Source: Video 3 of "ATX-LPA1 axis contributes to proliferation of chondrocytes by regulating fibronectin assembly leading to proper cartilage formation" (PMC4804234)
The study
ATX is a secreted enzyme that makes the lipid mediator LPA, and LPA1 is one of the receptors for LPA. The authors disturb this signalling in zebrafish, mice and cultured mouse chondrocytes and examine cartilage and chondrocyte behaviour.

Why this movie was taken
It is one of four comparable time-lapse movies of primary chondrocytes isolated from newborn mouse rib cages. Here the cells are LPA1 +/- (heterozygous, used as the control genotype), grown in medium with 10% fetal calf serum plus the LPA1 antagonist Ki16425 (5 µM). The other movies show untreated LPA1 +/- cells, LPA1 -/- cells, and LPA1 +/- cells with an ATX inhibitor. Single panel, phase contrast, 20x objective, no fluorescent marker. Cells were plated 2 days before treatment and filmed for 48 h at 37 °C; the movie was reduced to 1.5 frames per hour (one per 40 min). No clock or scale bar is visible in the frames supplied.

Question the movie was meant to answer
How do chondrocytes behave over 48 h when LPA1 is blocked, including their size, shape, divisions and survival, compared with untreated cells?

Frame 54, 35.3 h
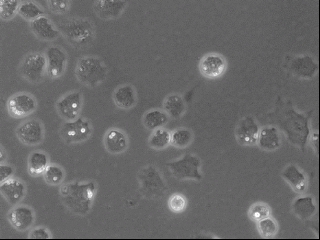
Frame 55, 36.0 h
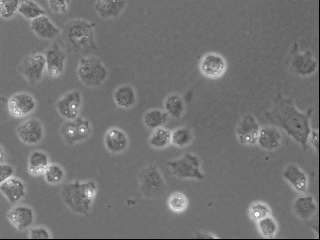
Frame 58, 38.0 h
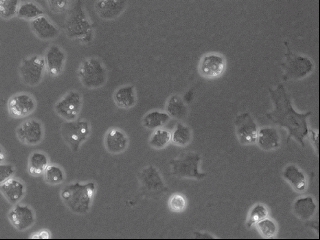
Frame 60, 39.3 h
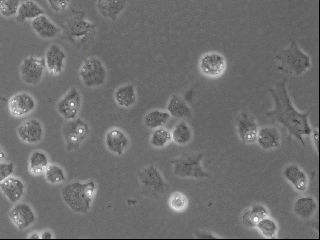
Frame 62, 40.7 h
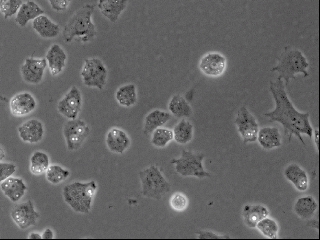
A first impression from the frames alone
Proliferation slows late: nine in-view divisions by 30.7 h, then one more up to 48 h. Seen: nine divisions of wholly visible cells begin at 8.7-30.7 h, and only one (43.3 h) follows although more cells are present; one cropped cell also divides at about 38 h, and one cell contracts in the last frame. My notes count eight late divisions in the untreated field. Early mitoses may be cells already committed to divide before the drug acted, with the lack of LPA1 input showing only in the next G1. That would place the effect on cycle entry, since rounding, cleavage and respreading stay fast and complete. Small numbers, cell-density differences and chance are real alternatives.

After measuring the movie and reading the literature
Few second divisions when LPA1 is blocked
In the single field filmed with an LPA1 blocker, nine of ten fully visible cartilage-cell divisions fall before 31 hours and only 1 of 18 daughters divides again by 48 hours, but with so few cells chance is not excluded and the authors already report reduced entry into the cell cycle.

Chondrocytes use LPA signalling through LPA1 to enter S phase. The question is whether the film with the LPA1 blocker Ki16425 shows division failing only late, because early mitoses were already committed.

The count is correct: 9 of 10 wholly visible divisions fall between 8.7 and 30.7 h and one at 43.3 h. The statistics do not carry a claim of decline. The boundary was drawn just after the ninth event; allowing any cut gives p=0.11, and adding cropped divisions and a last-frame contraction gives p=0.10. The untreated field has 11 then 9 divisions, the ATX-inhibitor field 11 then 5, LPA1-null cells 3 then 2. The drug has one field.

Following daughters says more, though still little. Of 18 Ki16425 daughters 1 divides again in view, against 8 of 22 untreated and 4 of 22 with the ATX inhibitor. Sisters behave alike, so mothers are the proper unit: the comparison with untreated cells is then p=0.075 and with the ATX inhibitor p=0.28. Five of nine late untreated divisions are first divisions of founders, so daughters are not the whole difference.

I first thought the longer doubling time in Figure S3b would by itself create the trough. It does not. If every Ki16425 daughter cycled at that pace, about nine would have re-divided, not one. Untreated cells fall short too, 8 against about 16. The Methods explain why the plot may mislead: only cells that divided twice were measured, so daughters that pause or stop are left out in every condition.

The committed-cell idea has something for it: up to 31 h the drug and untreated rates are equal. Against it, no visible cell divides in the first 8 h, and mitoses at 20-31 h are too late for cells in S phase before the drug, assuming an ordinary S plus G2. How long the drug was present before frame 1 is not stated.

The best reading is reduced return of daughters to the cycle, with chance a serious rival. Cause and cycle phase are untested in the film. The paper already concludes that LPA1 loss delays S-phase entry (Figures 3, 4 and S3), and its BrdU curve for Ki16425 is flat after 36 h. Daughter quiescence after a stress felt by the mother is known with glucose withdrawal. What remains is a modest check: re-score the original 5-10 min recordings, over many fields, for the fraction of daughters that divide again.

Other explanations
(a) Chance or choice of field (about 30%). FOR: corrected p=0.11, Fisher Ki v untreated p=0.10, clustered lineage p=0.075, one field. AGAINST: every point estimate goes the same way as the paper's well-based assays.
(b) First reader: early mitoses committed before the drug, loss appears in the next G1 (about 15%). FOR: early rate equals untreated (1.25 each); daughters seldom re-divide. AGAINST: no visible division in the first 8 h, when cells already in S/G2 should divide; mitoses at 20-31 h are too late for pre-drug S entry if S+G2 is about 8-12 h (established knowledge, not measured here). A delayed effect without pre-commitment remains possible. Drug-to-frame-1 delay is not stated.
(c) Crowding, death, detachment, focus or missed events (about 5%): the Ki field is the sparser one and the denser untreated field keeps dividing; no wave of loss of attached cells; drift is negligible.

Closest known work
PMC4804234 (opened; source and nearest): same cells, drug and recordings; longer doubling time and less S-phase entry. Left as new: only the time course in one field and the fraction of daughters seen to re-divide (1 of 18), neither conclusive.
PMC10359942 (opened): hTERT-RPE1 cells complete the current cycle after glucose withdrawal, and daughters of G1-exposed mothers mostly become quiescent through p21. Same logic as the first reader's; different stimulus and cells, with cycle reporters.
PMC7736809 (opening of abstract only): review in which mitogen signalling over the mother cycle controls daughter S-phase entry.
Searches returned no other chondrocyte time-lapse on this.

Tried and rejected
A trough produced by the longer S3b doubling time alone: rejected by simulation (8.9 expected v 1). Cell-level log-rank p values: replaced by mother-clustered permutation, which weakens both. Automatic mitosis detection: swamped by debris. LPA1 -/- 'division' at f36 is a respreading cell, and f22 stays doubtful. Untreated f64 was first missed, then confirmed. Starting cell numbers are by-eye estimates, so rates are rough.

